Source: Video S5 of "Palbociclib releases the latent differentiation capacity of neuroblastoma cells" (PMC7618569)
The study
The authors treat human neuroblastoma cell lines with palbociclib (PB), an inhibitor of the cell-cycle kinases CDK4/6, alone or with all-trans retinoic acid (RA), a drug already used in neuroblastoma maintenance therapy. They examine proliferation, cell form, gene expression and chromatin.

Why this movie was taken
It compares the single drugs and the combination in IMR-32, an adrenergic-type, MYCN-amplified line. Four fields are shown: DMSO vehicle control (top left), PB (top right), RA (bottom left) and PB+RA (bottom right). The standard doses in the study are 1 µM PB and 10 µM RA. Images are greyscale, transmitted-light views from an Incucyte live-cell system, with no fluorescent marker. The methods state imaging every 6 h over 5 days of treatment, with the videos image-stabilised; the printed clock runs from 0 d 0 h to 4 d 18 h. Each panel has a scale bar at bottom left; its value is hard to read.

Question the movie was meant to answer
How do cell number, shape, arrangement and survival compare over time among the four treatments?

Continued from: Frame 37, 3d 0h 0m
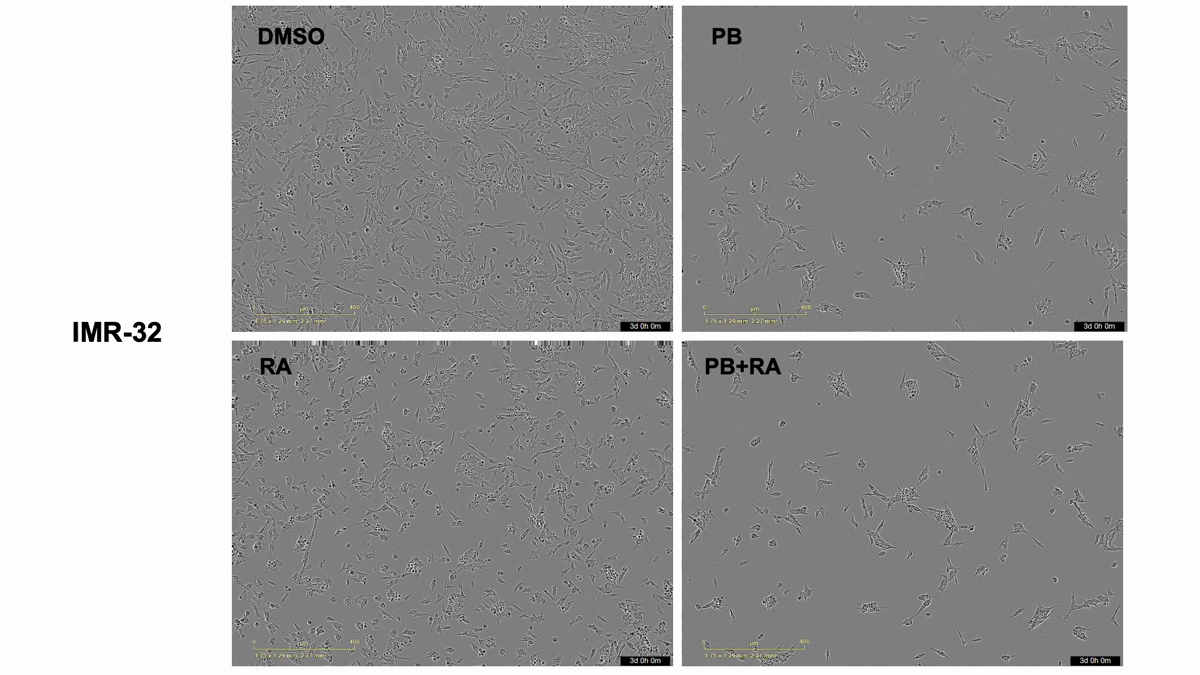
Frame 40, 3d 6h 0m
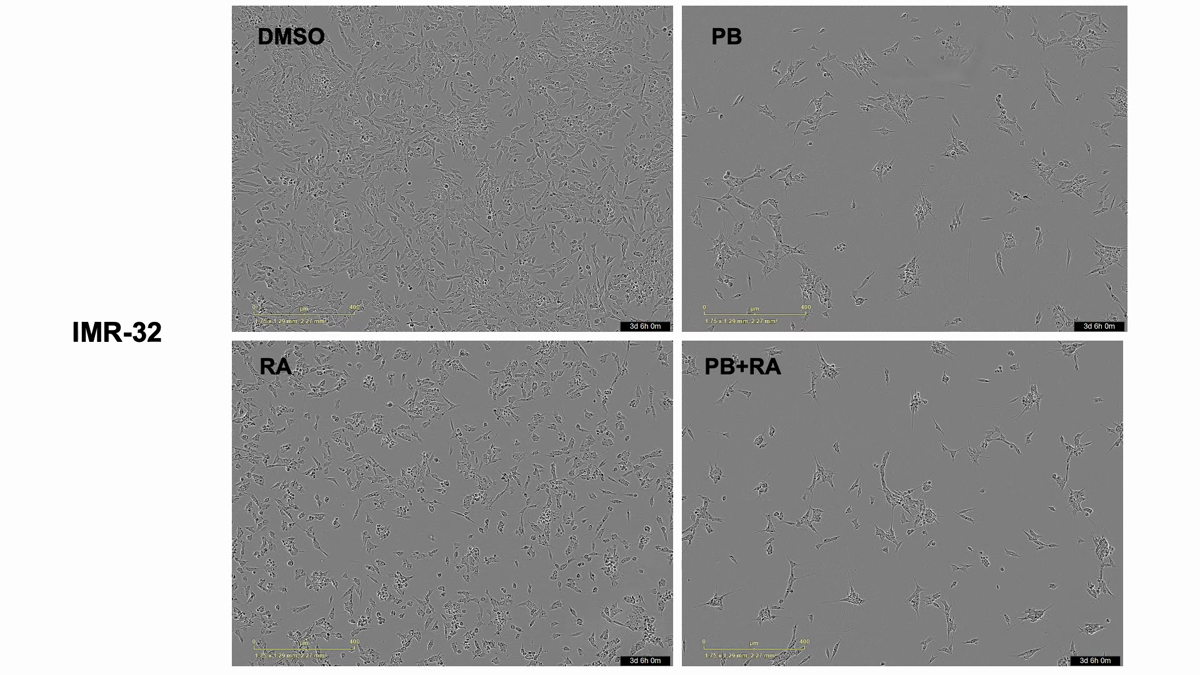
RA cells now appear to behave in two ways: spindles keep crawling, while tight clumps of round cells stay put. The long cord has come apart into separate cells, yet several round-cell clumps remain at roughly their earlier sites. Cells in these clumps probably grip each other more strongly than the substrate. Persistence over 6 h makes synchronised mitosis an unlikely explanation for whole clumps, but cannot tell viable aggregates from dying ones.

DMSO cells close more of their remaining gaps, and spindles near the lower edge pack into broader sheets, consistent with continued cycling.

PB cells gather into spiky clusters and a branching chain toward the lower left, still far from confluence. PB+RA cells recast their central node as a curved strand ending in a compact group. The cluster that trailed a long process no longer shows it, but other islands still radiate fine, straight ones. Individual extensions therefore come and go while the islands as a class stay bristled, which fits exploratory neurite growth as well as the motility of arrested cells.

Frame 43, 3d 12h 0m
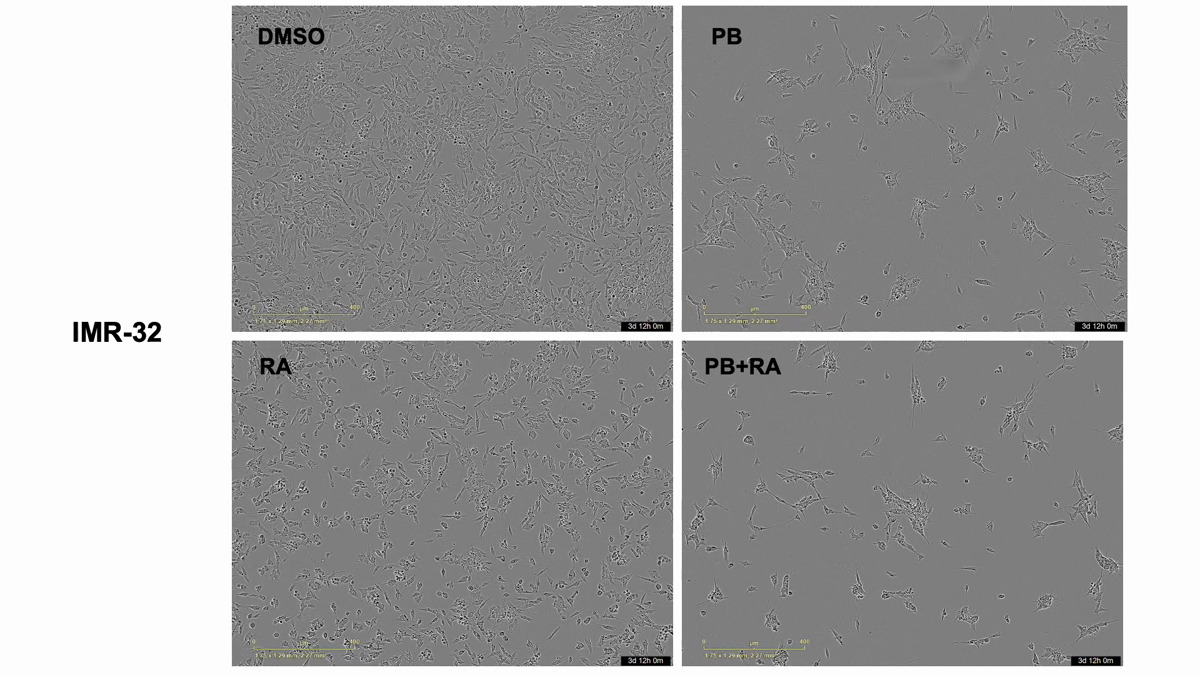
RA clumps are behaving as adhesive aggregates that can loosen. Several tight round-cell groups hold near their 6 h-earlier positions, but one toward the lower left opens into a looser row of angular cells, and another farther right strings out. If these are the same groups, at least some of their cells are probably alive and can spread again, although clumps that stay tight could still include dying cells. RA spindles around them keep reshuffling and gain ground slowly, now covering about half the field, with no lasting neurite network.

DMSO cells press closer to confluence, spindles overlapping in broad sheets over about three-quarters of the field, so cycling probably continues despite crowding.

PB cells draw out a bundle of long, parallel spindles at an upper group, while the lower-left chain fans into a wider mesh, and their cover creeps up. PB+RA cells collapse their curved strand into a broad, spiky central cluster, and neighbouring groups also loosen into aligned spindles, without any gain. Fine, straight processes project from clusters in both fields, clearest where PB+RA islands stand alone. This fits early differentiation as well as motility in arrested cells.

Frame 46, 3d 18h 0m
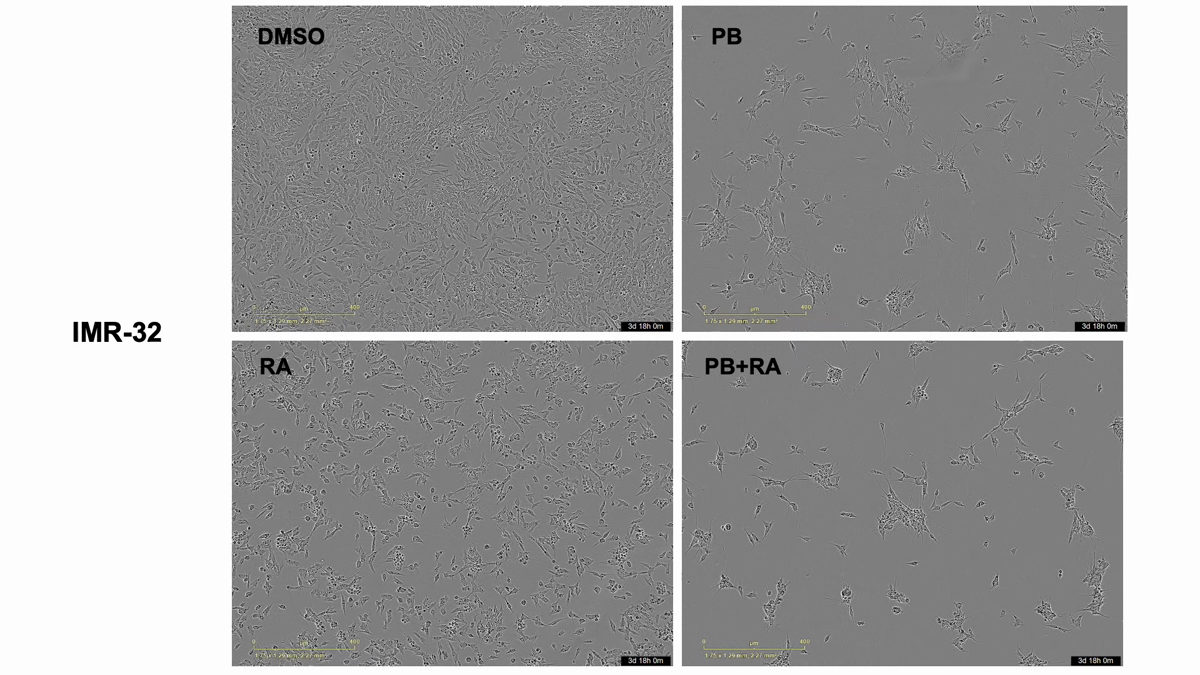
Cell-cell grip keeps competing with crawling, so the palbociclib-treated groups take new forms. In PB, the bundle of long, parallel spindles contracts into a broader, compact cluster, and the lower-left mesh separates into denser groups. The bundle itself was therefore a passing arrangement of cell bodies, but the contracted clusters bear many fine processes, so its loss does not argue against early differentiation. PB cells also cover a little more substrate, about 21% of the field, nearly double their level at 1 d 18 h, so growth restraint is incomplete or the cells are spreading.

PB+RA cells tighten their central cluster into a dense core with long, thin processes, while an upper-right group stretches into a long diagonal strand. They cover no more than they did a day ago, without evident mass loss, which favours arrest with active motility.

RA cells reshuffle too. A tight round-cell clump persists close to its earlier site toward the lower left, while longer spindles appear around other groups, some roughly parallel. They still form no neurite network or continuous sheet, so growth restraint remains intermediate.

DMSO cells fill more of the remaining lanes near the lower edge, probably through both division and spreading.

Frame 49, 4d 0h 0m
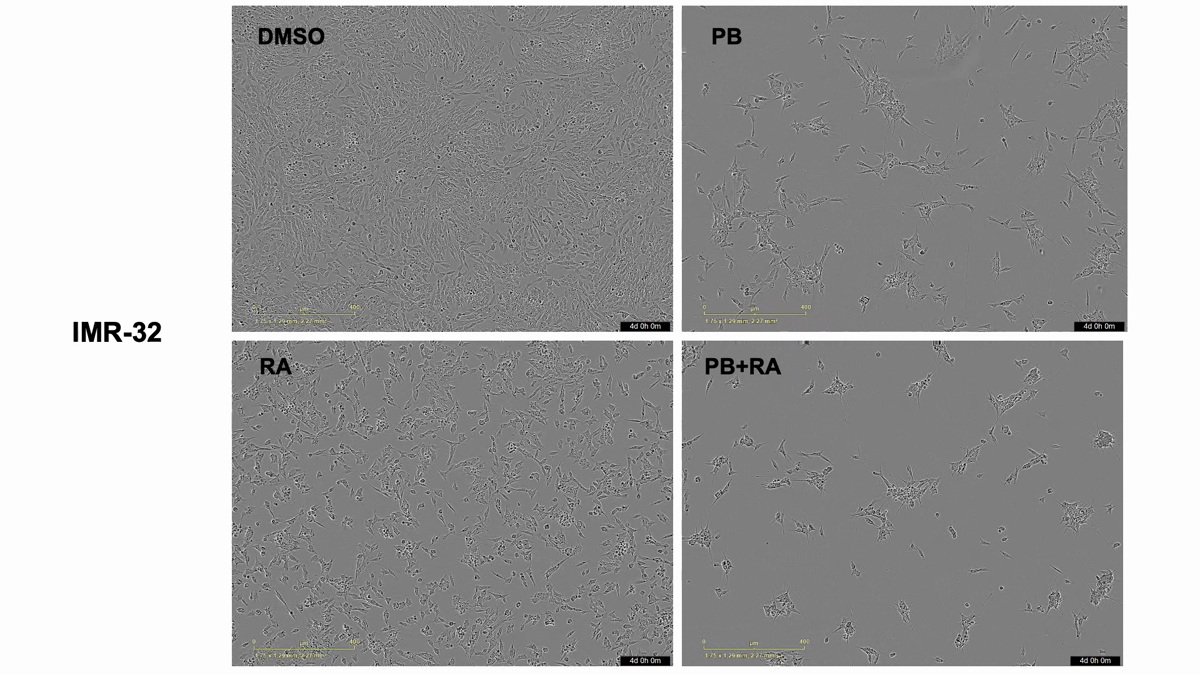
Crowding is now giving the DMSO population a shared order: with little bare substrate left, spindles lie side by side in curving streams, most clearly toward the lower right. Elongated cells in other dense cultures align by steric contact and crawling along neighbours, so this probably reflects packing rather than differentiation. Small gaps still remain near the lower edge.

RA cells keep open spaces and no comparable alignment, supporting slower net growth. At the site of the lower-left round-cell clump, there is now a looser group edged with angular, spread cells, which suggests that some clumped cells remain viable. A right-hand clump stays tight, so its state is unresolved.

PB+RA cells split their central core into a compact group and an elongated one bearing an arm, while the long diagonal strand shortens into a denser cluster. A separate island toward the right radiates fine processes from its whole rim, one about 90 µm long, as early neurites would. PB cells instead stretch a central group into a chain, reconnect their lower-left groups and gain more ground, to about 24% of the field. Motile arrest still fits PB+RA, but PB alone now looks like slow growth or enlargement under restraint.

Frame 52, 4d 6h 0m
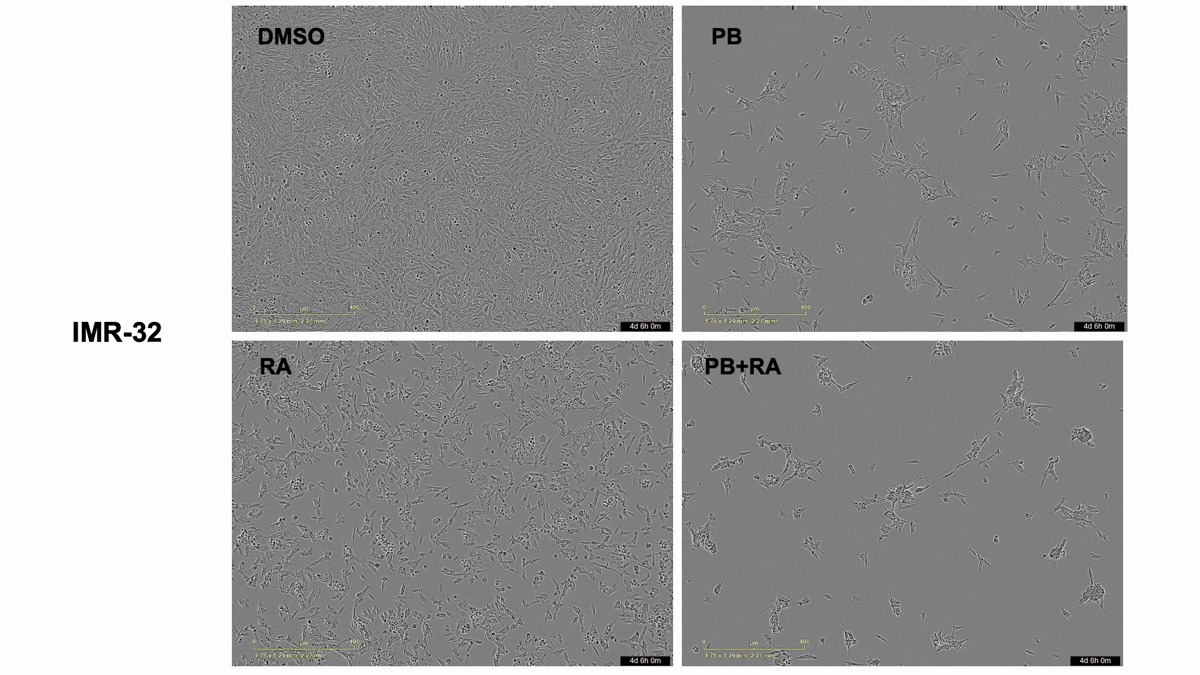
DMSO cells have nearly run out of free substrate: the small gaps left near the lower edge 6 h ago are mostly closed by finer, tightly packed spindles, though a few openings persist toward the upper edge. Division and squeezing between neighbours probably both contribute, although near confluence the area covered no longer reports growth well. Dark, round cells remain scattered through the sheet without holes opening around them, arguing against widespread death.

PB+RA cells reconnect across bare substrate. The central cluster now joins an intermediate group, and through it one farther to the upper right, by a thin cord whose free span is about 220 µm, beaded with cell bodies. Migrating cells trailing or stretching contacts could make this, as could neurites with cells crawling along them; persistence is the test. The central cluster also radiates fine, straight processes that reach no partner. PB cells likewise turn their central chain into a descending strand linked by thin processes, while a lower group fans out with a tapered end. PB cover still creeps up, whereas PB+RA shows no gain.

RA cells remain short spindles and round-cell clumps, slowly filling their gaps. A conspicuous branched cell form near mid-field is no longer recognisable, but cells move too far in 6 h to say whether it changed shape or left.

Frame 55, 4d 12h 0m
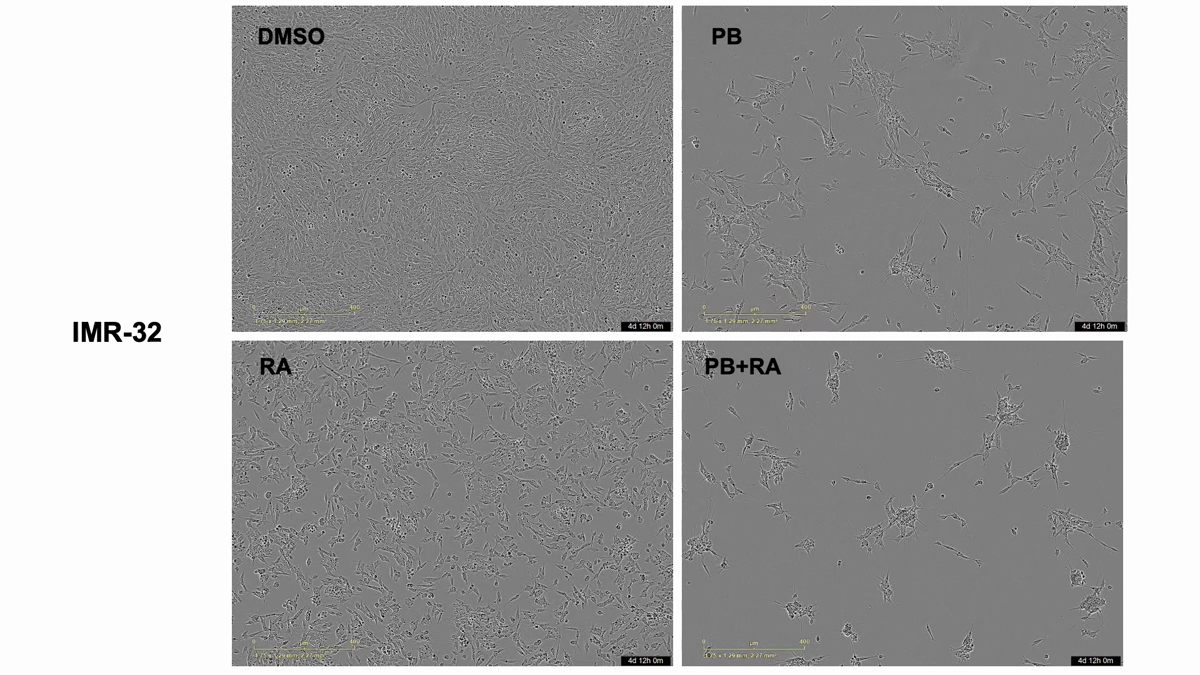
The PB+RA link weakens but is not lost. Along the route that carried the cord 6 h ago, a rounded cell on a thin thread still reaches out from the central cluster, and a slender chain of cells still comes toward it from the upper-right groups; only a short gap, about 30 µm, separates them. Cells are probably moving along or pulling on the connection, so it is neither a fixed neurite nor a chance alignment. The central cluster rounds up, and another island toward the right sends fine, straight processes outward in nearly every direction, some about 100 µm long. Compact cell-body groups with radiating processes are what early neuronal differentiation would look like, though no marker confirms it.

Most PB+RA cells now sit in such islands, whereas PB cells keep their long central strand and form looser, spindle-rich meshes, including one along the right edge. RA may be shifting the balance from spreading toward cell-cell grip in the arrested cells. PB cells now cover about 27% of the field and PB+RA cells about 15%, the reverse of their starting order; compaction, cells leaving the field or gradual death could each hold the combination down.

RA cells again hold round-cell clumps among short spindles, with open gaps and no neurite network, so retinoid alone remains intermediate. DMSO cells, virtually confluent, bend into clearer streams and fans, probably through continued crawling in a packed sheet, and scattered round cells open no holes.

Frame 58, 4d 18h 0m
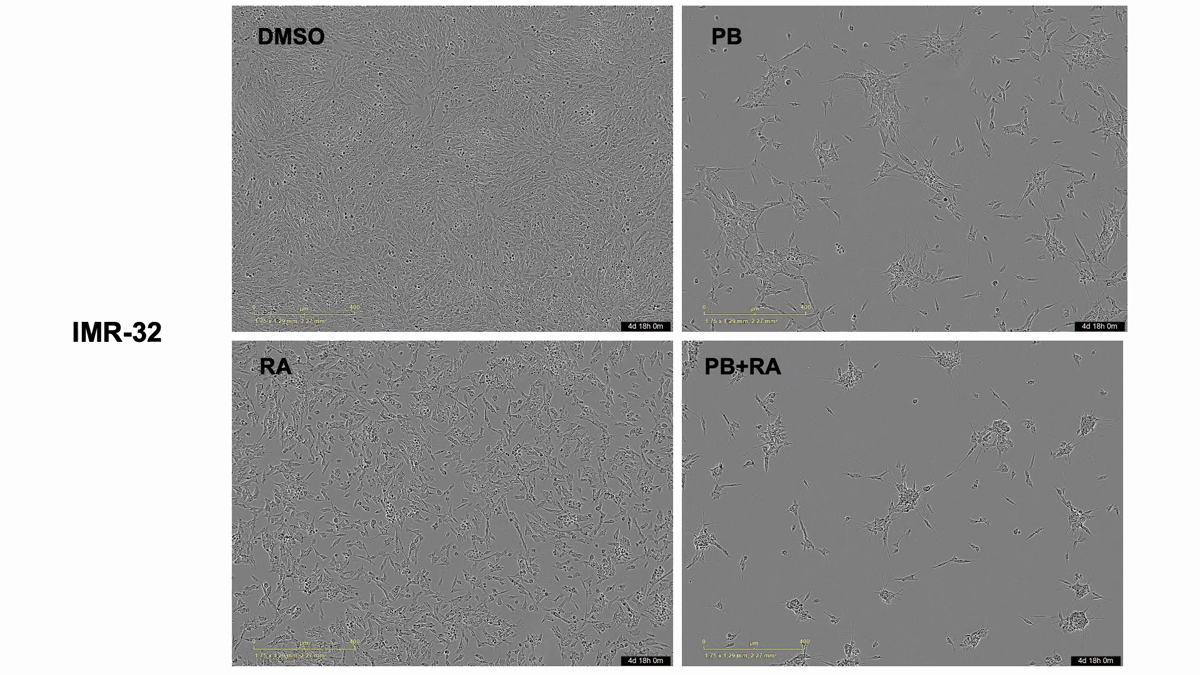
Over the last 6 h the PB+RA cells re-form their link. A single cell on thin processes again bridges the central cluster and the dense upper-right island, a span of about 280 µm along the route used 12 h ago. A connection that fails and returns fits cells crawling on or pulling at neurite-like contacts better than one fixed neurite. Other islands keep fine, radiating processes, and their compactness strengthens the idea that RA tips arrested cells toward cell-cell grip, though some loose spindles remain.

In PB, the long central strand gathers into a fanned upper cluster and a lower one, still joined by several thin, near-parallel strands, one about 150 µm long. The lower-left meshes draw together with long parallel spindles along one side.

DMSO cells narrow a remaining gap near the upper edge, probably by crawling as well as division, and their streams persist. RA cells still leave gaps around spindles and round-cell clumps, but now cover nearly three-quarters of the field.

By the end, PB+RA cells show the strongest restraint, covering no more substrate than at the start. PB cells grew little for two days and then more than tripled their starting cover, and RA cells quadrupled theirs. Thin processes are commonest in the two palbociclib fields, suggesting early neuronal form there. Gradual death in PB+RA remains possible, and testing it would need death and cell-cycle markers.

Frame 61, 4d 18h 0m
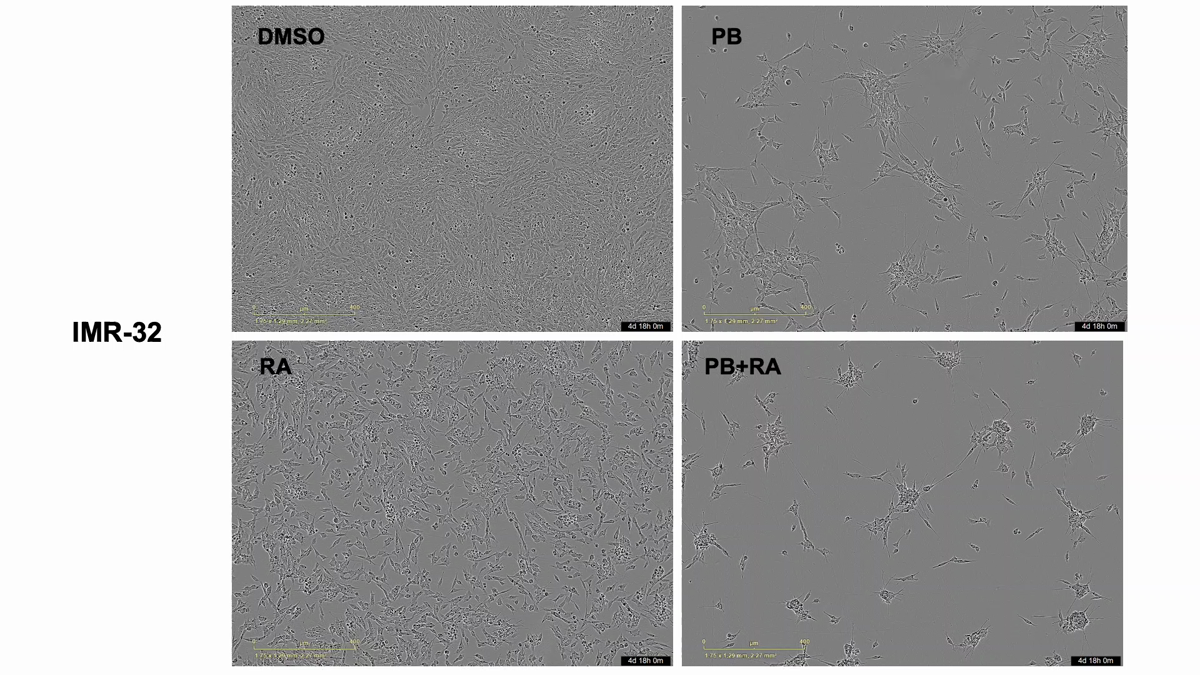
No biological time passes here: the clock stays at 4 d 18 h, and the same cells keep the same positions, outlines and contacts in all four fields. Neighbouring time points have shown groups re-forming within every 6 h, so this stillness means the same moment is being held. It does not mean that cells stopped crawling or settled into a stable state.

The held view therefore adds no test of whether the compact PB+RA islands last, or whether the tight round-cell clumps under RA are viable. The endpoint reading stands: DMSO cells form a confluent, streaming sheet, RA cells remain numerous with open gaps, and both palbociclib populations stay sparse, with the combination gathered into the tightest islands.

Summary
IMR-32 cells divide under MYCN drive, crawl over the substrate and stick to one another. Palbociclib should hold RB active and block S-phase entry, while retinoic acid acts through RAR/RXR on transcription. For the first half day all four populations simply attached and spread. By 1 d DMSO cells were edging ahead, and by 1 d 18 h clearly so; they covered about half the field by 2 d 12 h, formed aligned streams by 4 d and were virtually confluent at 4 d 18 h. RA cells increased more slowly, to nearly three-quarters of the field, mixing short spindles with round-cell clumps. PB cells stayed near 12–14% cover from 1 d to 2 d 6 h, then slowly doubled it to about 27%, forming spiky clusters and meshes. PB+RA cells began denser than PB, peaked near 20% at 1 d, drew in to about 16% by 2 d 6 h and stayed there, gathered into islands. From about 2 d 6 h those islands, and later PB clusters, bore fine, straight, neurite-like processes up to about 100–150 µm. Single processes and cords came and went, but the bristled form lasted to the end.

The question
The movie answers this partly. Net growth ranks DMSO > RA > PB > PB+RA: cover rose more than eightfold (limited by confluence), fourfold and just over threefold, and ended slightly below its start in PB+RA. The combination therefore restrains expansion most, although compaction hides cell number and PB's late gain shows that its block is incomplete or that cells spread. Arrangement is clear at 4 d 18 h: a streaming sheet in DMSO, gapped spindles and clumps in RA, spindle-rich meshes in PB and tight islands in PB+RA. Shape differs too: thin radiating processes mark the palbociclib fields, most clearly PB+RA, while RA alone shows few. They suggest early neuronal differentiation without proving it, and link only a few islands. Survival is unresolved: there is no abrupt mass death, but gradual loss cannot be excluded. Each treatment has one field, without cell counts or death markers.

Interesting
PB+RA cells compact into islands with radiating processes while PB cells keep looser meshes. RA may strengthen cell-cell adhesion in arrested cells as they become neuron-like; in other work IMR-32 under both drugs for 10 days formed large clusters joined by neurite networks [PMC12676116], so these islands may be an early stage. The pattern is fairly certain, its cause is not. Neuronal markers such as TUBB3, a caspase reporter and N-cadherin or integrin perturbation would test it.

PB cells stall for more than a day and then double their cover. Cells arrested by CDK4/6 inhibitors commonly keep growing in size [PMC10912267], but isolated PB cells look no larger late than early, which leans toward some escape, perhaps through CDK2, or immigration. Confidence is high for the coverage gain and low for its cause. FUCCI reporters, EdU and lineage tracking would test it.

Some RA round-cell clumps persist, while others seem to loosen into spread cells, for example around 3 d 12 h and 4 d. Clumping may be a reversible adhesive state. Confidence is low to moderate, because identities were not followed. Imaging every 10 minutes with nuclear and viability labels would show whether the same cells respread.

